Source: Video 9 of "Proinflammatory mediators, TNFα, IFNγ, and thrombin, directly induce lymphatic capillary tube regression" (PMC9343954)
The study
The authors grow human dermal lymphatic endothelial cells in 3D gels in serum-free medium with defined growth factors, let them assemble into tube networks, then add inflammatory mediators, drugs or both to see how the networks respond.

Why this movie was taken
It is one of a set comparing drug mixtures. The gel is collagen. Tubes formed for 48 h with forskolin, IBMX, SB239063 and tubacin; the film covers 48-72 h. Present during filming: TNFα, IFNγ and thrombin, plus forskolin and IBMX (raise cyclic AMP) and inhibitors of p38 (SB239063), HDAC6 (TCS HDAC6 20b), GSK3β (SB415286), ALK4/5/7 (SB431542) and ALK1/2 (K02288). Single-panel, greyscale transmitted light, no fluorescent marker, 10x objective. Stated interval 10 min, playback 12 frames/s; the file's frame count does not match this exactly. No clock or scale bar seen.

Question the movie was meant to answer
What happens to an established tube network over a day with these mediators and drugs together?

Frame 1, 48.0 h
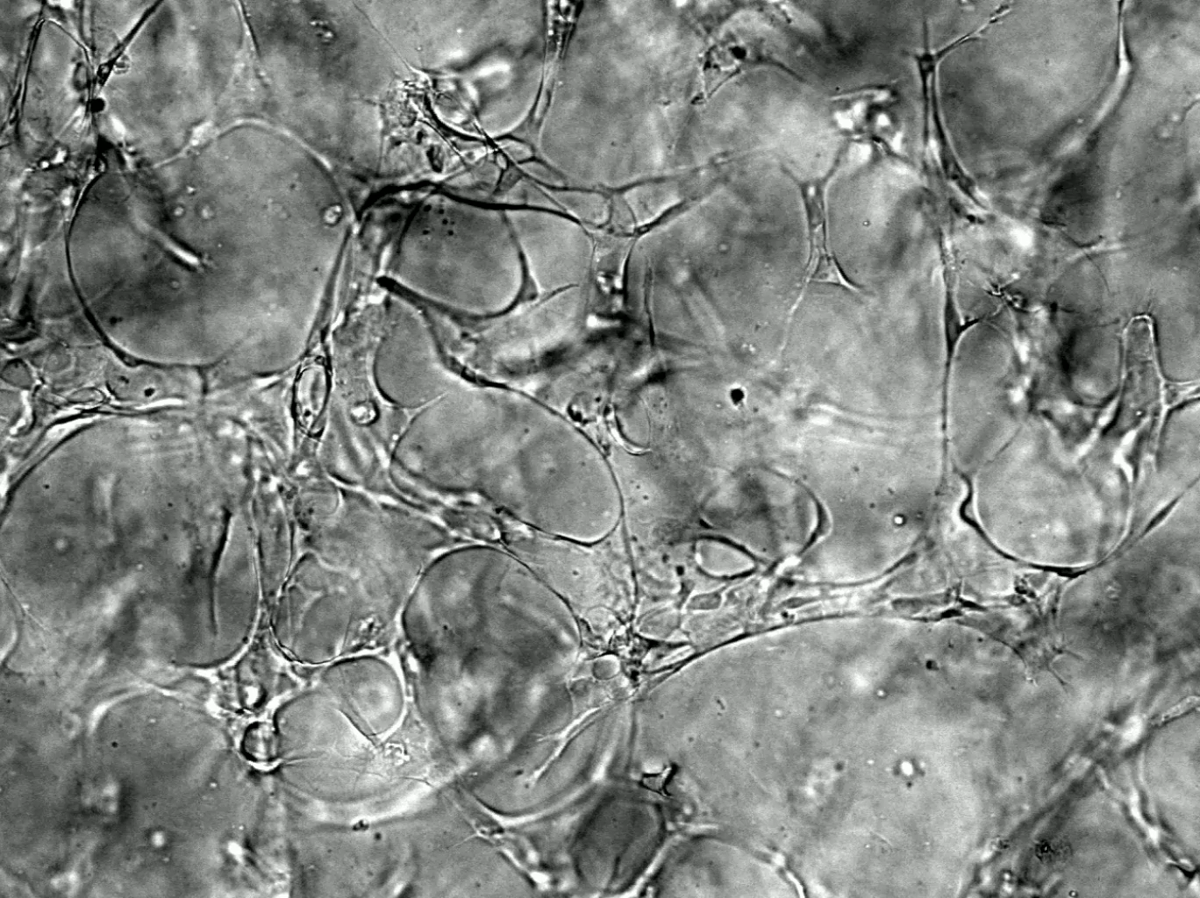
Human dermal lymphatic endothelial cells have spent two days turning a collagen gel into a capillary-like network. In related 3D cultures, endothelial cells adhere to collagen through integrins, cut paths with membrane-type metalloproteinases, and form lumens by moving and fusing vesicles along acetylated microtubules under Rac1/Cdc42 control. VE-cadherin junctions then hold the walls together. Cyclic AMP usually supports those junctions, and HDAC6 inhibition preserves acetylated tubulin.

The experiment now sets opposing signals against each other. Thrombin typically drives RhoA-dependent contraction, while TNFα and IFNγ activate inflammatory programmes that loosen junctions and can kill cells. The drugs raise cyclic AMP and block p38, HDAC6, GSK3β and TGFβ/BMP-family receptors, so the test is whether together they protect the tubes.

At 48 h the network is extensive and connected: long, thin cell-lined walls meet at branch points and sweep in smooth arcs, which suggests that they are under tension or distended. A blunt, finger-like tip bears fine protrusions, and a nearby junction sends spikes into the gel, so some cells are probably still probing matrix. Some rounded spaces may be wide lumens, others gel enclosed by tubes; one unlabelled plane cannot settle which. A few dark or refractile bodies may be dead cells, but widespread collapse is absent.

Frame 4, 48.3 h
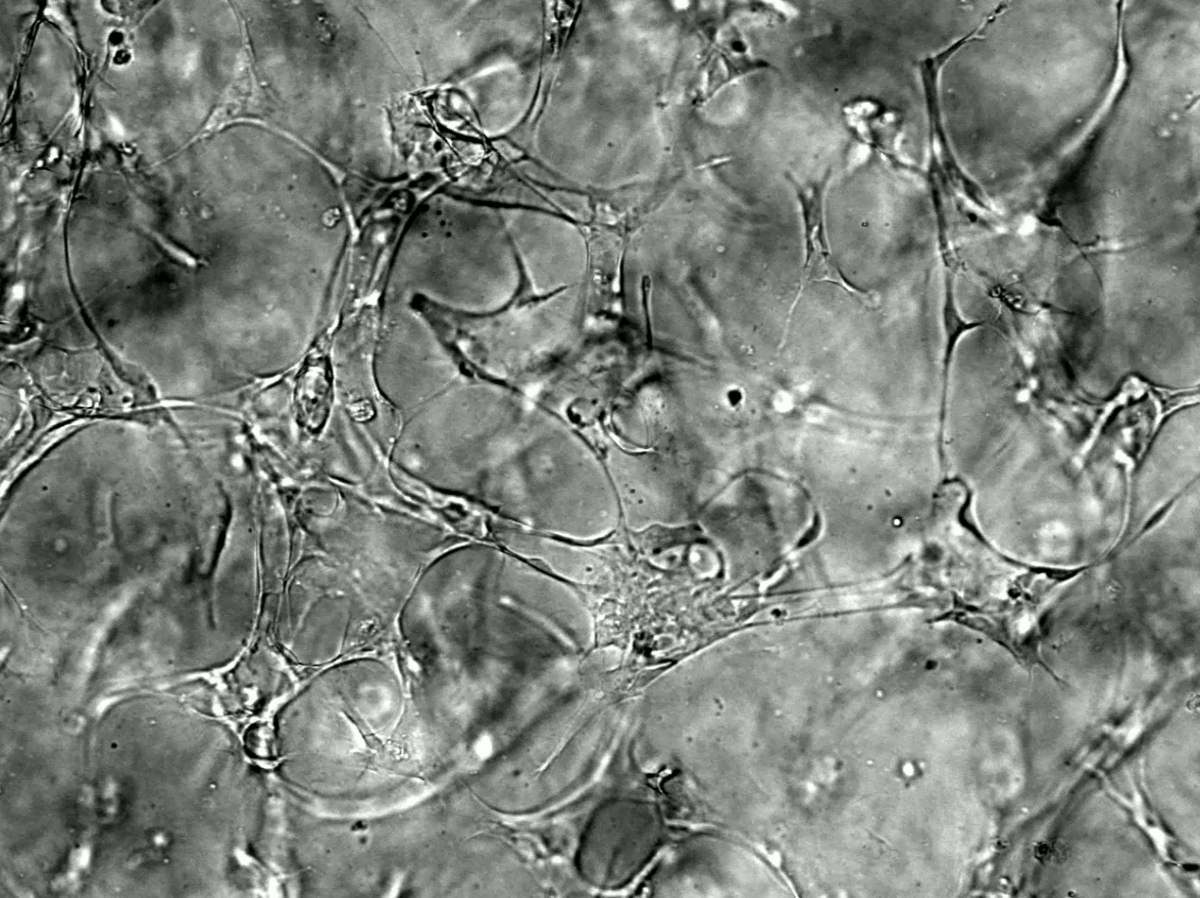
Several endothelial cells are pulling back and bunching up, so the drug mixture has not kept this network still, although most long tube walls stay connected. The blunt finger near the edge withdraws first, leaving a compact cluster at its base, so my reading of that tip as probing gel no longer fits well. In the central lower junction, thin partitions between small compartments progressively give way to a coarse granular mass, while the neighbouring lens-shaped space becomes smaller and rounder. The cord leading from it straightens and loses cross-links. Higher up, the dark blunt end of a tube wall edges toward its remaining attachment, moving most late in the interval.

Actomyosin contraction with local loss of adhesion would explain this. Thrombin can act through PAR1 and RhoA within minutes, whereas cytokine-driven killing usually takes hours, so thrombin is the likelier trigger, but ordinary remodelling could contribute. The granular cells may be contracted, ruffling or injured; death is not established.

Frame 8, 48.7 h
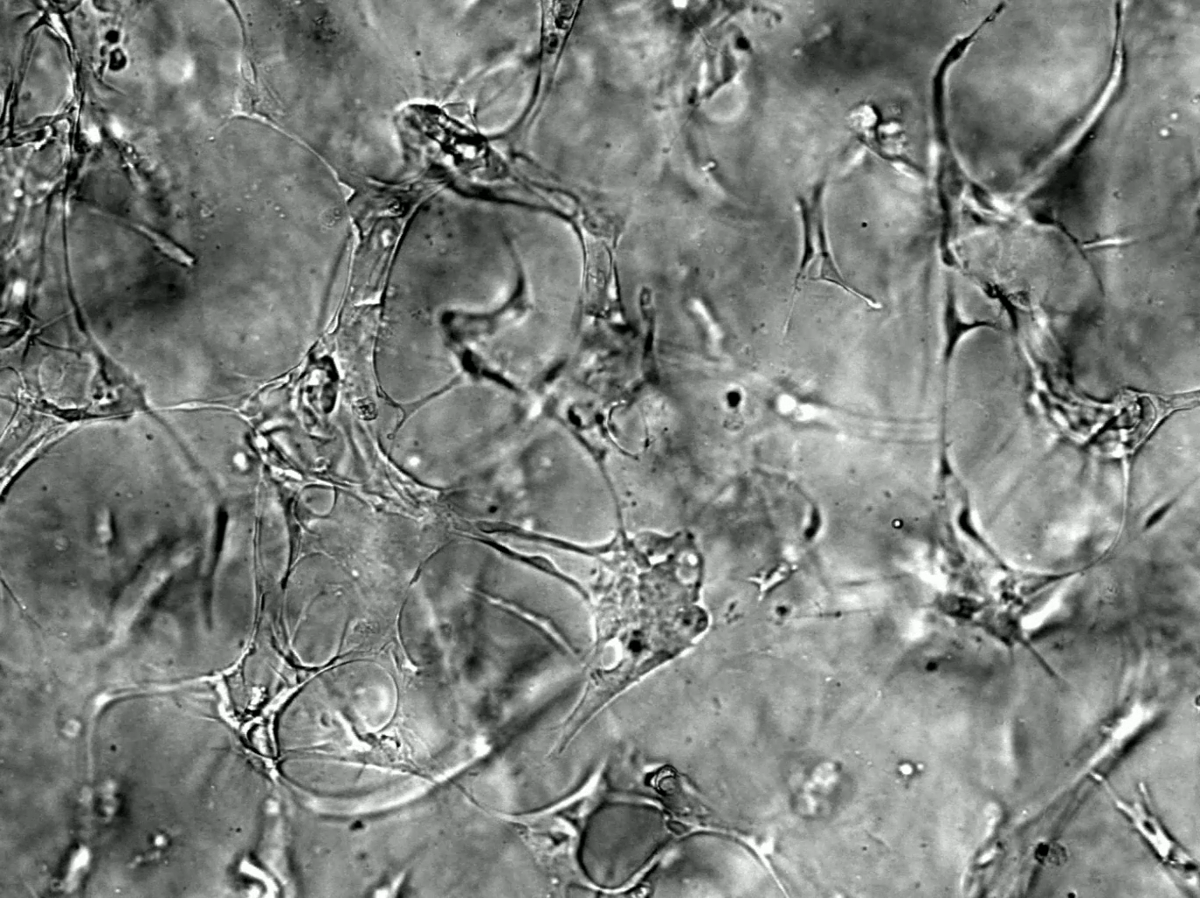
A major connection in the network has now failed. The central granular cell mass has let go of the two-stranded cord that tied it to the junction on its right. The upper strand thins and loses its left end first. The lower one stays taut until late, then leaves only a short fragment in the gel as the mass draws in to a smooth, rounded edge with a tapered tail below.

This order suggests tension exceeding adhesion, with load shifting to the second strand before it gives way. The right-hand junction bunches up too. Farther up, the blunt tube end recoils toward its base and the tangled cluster above it condenses into a compact body. Much of this appears in the last step, which a small focus change may exaggerate. The curved wall beside the mass becomes faint in that same step while its dark outer end stays in place, so I do not count the wall as lost.

RhoA-driven contraction still fits best, probably outpacing the cyclic AMP support. The rounding mass may be dying or only contracted. Several long walls persist.

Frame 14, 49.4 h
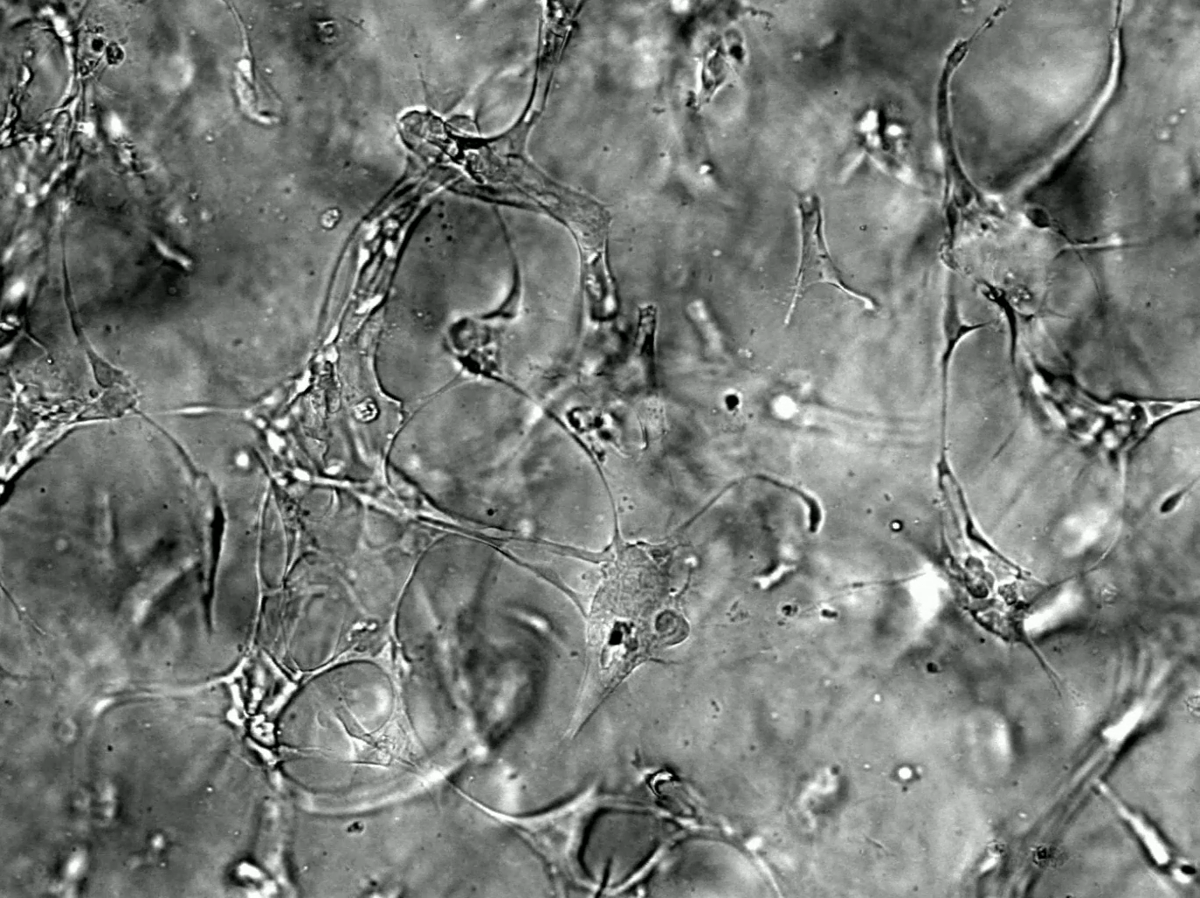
The network's thinner links keep failing while the endothelial cells draw in around their remaining attachments. The thin strand that joined the wide arching tube from the upper edge thins to a hair, breaks away and recoils into a club-shaped end by 49.4 h, showing it had been under tension. Below the arch, the sheet with the small round lumen gives way to taut threads, and the lower-left junction bunches up.

The arch's left limb changes abruptly near 49.1 h from two clear walls to a denser band with refractile bodies. The whole field refocuses in that step, so this is probably the same limb at another depth, not a tube condensing into a cord. Change continues after it, although more slowly.

The central mass has flattened and lost its coarse granularity while keeping two rounded inclusions, so the terminal rounding I suspected earlier looks less likely. The thin arc beside it is sharp again: it is the curved wall present at 48.0 h, still joined to the mass but cut loose from the cord at its far end. Sustained RhoA-driven contraction still fits; the refractile bodies could be blebs or vesicles, and death remains unproven.

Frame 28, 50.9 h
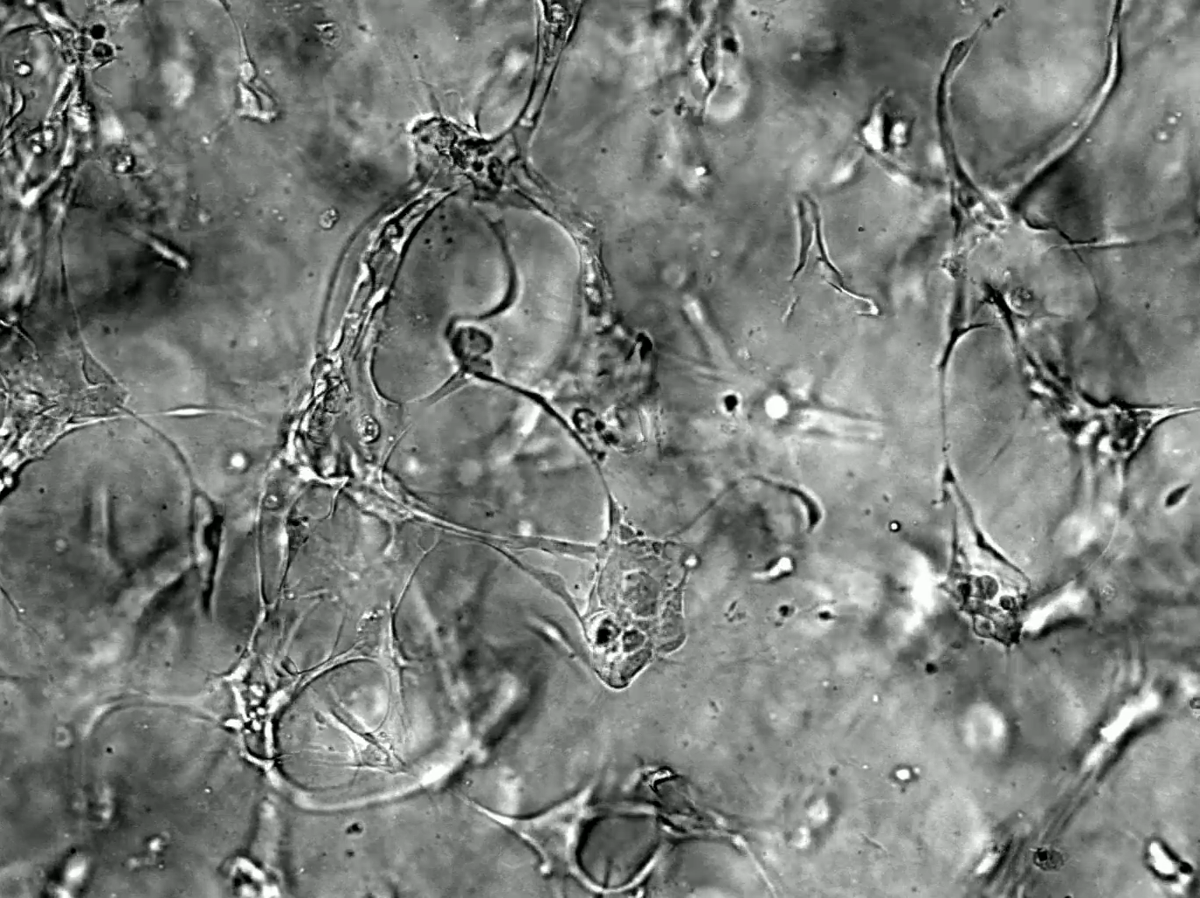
The endothelial cells keep withdrawing their extensions and gathering into compact clusters, but more gradually than in the earlier ruptures. The central mass pulls in its tapered tail first, leaving a blunt base by 49.6 h, then fills with rounded, sharply outlined compartments. The cluster at the lower end of the right-hand cord gives up its sideways thread and then its lower tail by about 50.3 h. It now hangs as a knot of rounded bodies from taut strands that still hold it from above.

This loss of anchors one by one suggests that contraction is outlasting adhesion to collagen. The compartments may be vacuoles, trapped lumen remnants, blebs or rounded cells; they make injury more plausible without proving death.

The big arch also contracts: its left corner pulls inward and its right limb narrows above a granular clump. The thin arc keeps its link to the central mass, so this older wall has not been pulled in. The lower ring and several long cords survive, so the mixture may be slowing collapse, although no untreated comparison is shown here.

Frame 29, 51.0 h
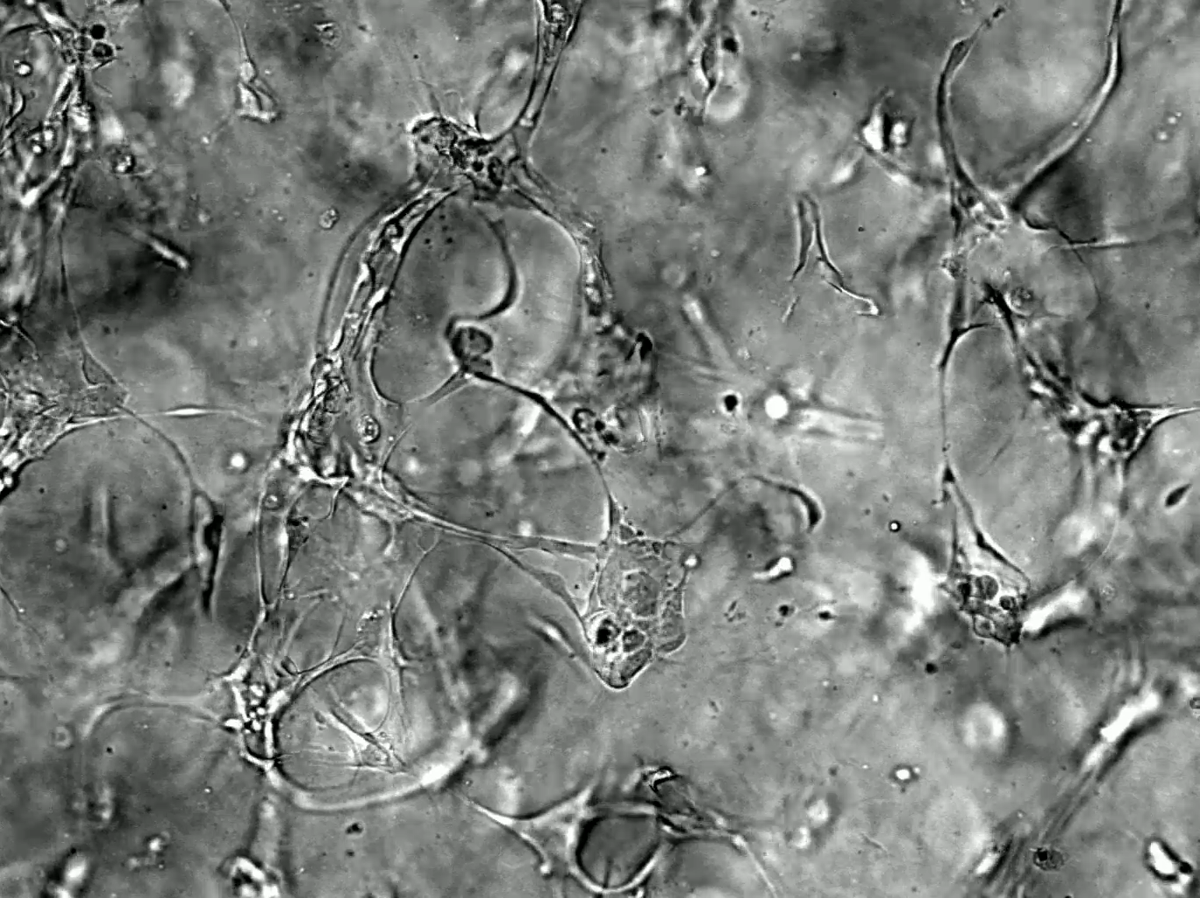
Nothing new can be said about the endothelial cells in this step, because the frame repeats the 50.9 h image. About a third of the file's frames repeat the one before, which also accounts for the surplus over the stated 10 min interval. The unchanged outlines are therefore no evidence that contraction paused, that the anchors held under load or that the drugs steadied the cells.

The system stands where it was: the right-hand knot on its taut strands, the thin arc joined to the central mass, and the big arch and lower ring still in place. Whether the remaining collagen adhesions can carry the tension left in these cells is the question for the next real image.

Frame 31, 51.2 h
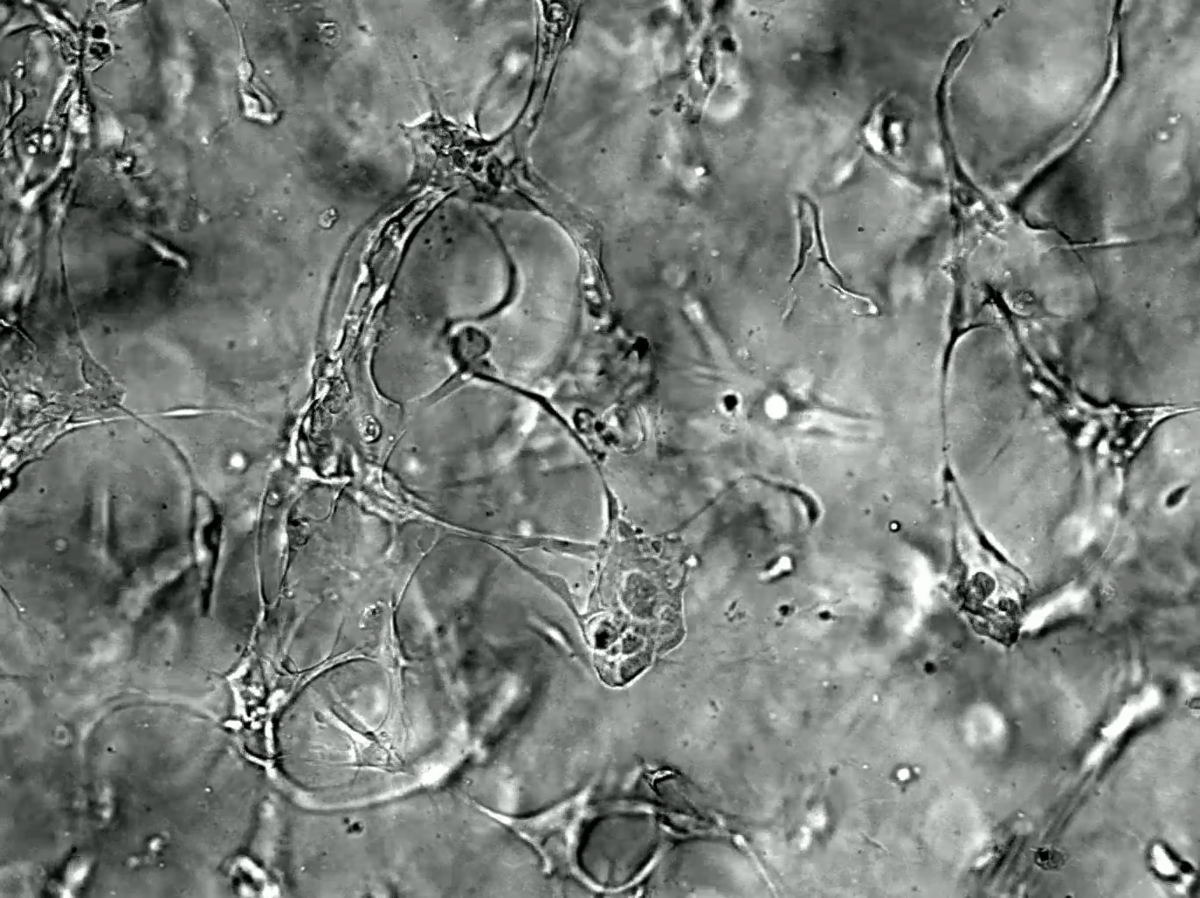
The endothelial network holds its layout and attachments over this interval. A brief focus shift makes walls look thicker and the central mass smoother, but they regain their earlier appearance when focus returns. So the arch, the twin cords to the central mass and the lower ring have neither contracted nor re-formed. Such reversibility supports reading the arch's sudden change near 49.1 h as a change of depth, while the broken strands and lost anchors elsewhere have stayed lost.

Two small local differences remain. The upper junction's rounded dark lobe now looks flatter and more spiky, and the right-hand knot's separate compartments look more tightly packed. Cells there may be shifting their cortical actin and adhesions, with the knot still contracting slightly, but an imperfect return of focus could explain both.

The surviving anchors evidently still carry the load. Without visible fragmentation or new detachment, this interval does not strengthen the case for death, and it is too short to show drug protection.

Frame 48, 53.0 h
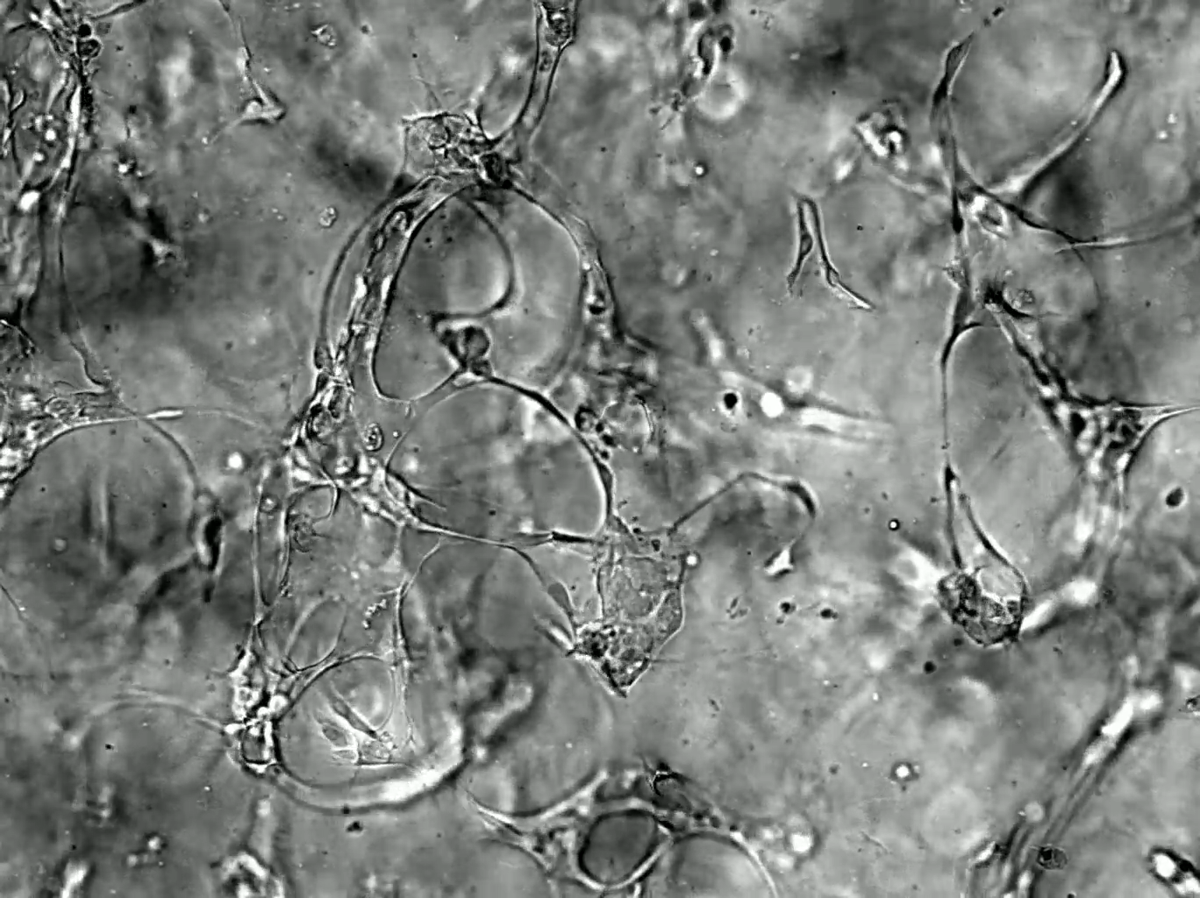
The endothelial cells are now reshaping more than they are rounding up, while one more tube limb lets go. At upper right, the limb that ran out of view breaks or releases within the first hour and shortens to a blunt, club-like end. It then moves little, as expected once its tension is spent.

The central mass progressively loses its large, sharply outlined compartments. Its upper part becomes a thin granular sheet, while small vesicle-like bodies gather at its lower end, which changes from rounded to pointed. The upper junction likewise flattens into an angular sheet. Because these changes build over several frames, focus alone is unlikely to explain them. Resolving blebs or vacuoles with partial respreading would fit, so separate rounded cells now seem a less likely explanation for the compartments; deflation of injured cells remains possible.

The right-hand knot rearranges its compartments around a clear space but keeps its suspending strands. The main arch and lower ring also persist, so collapse is slow and patchy; whether the drugs cause that cannot be judged here.

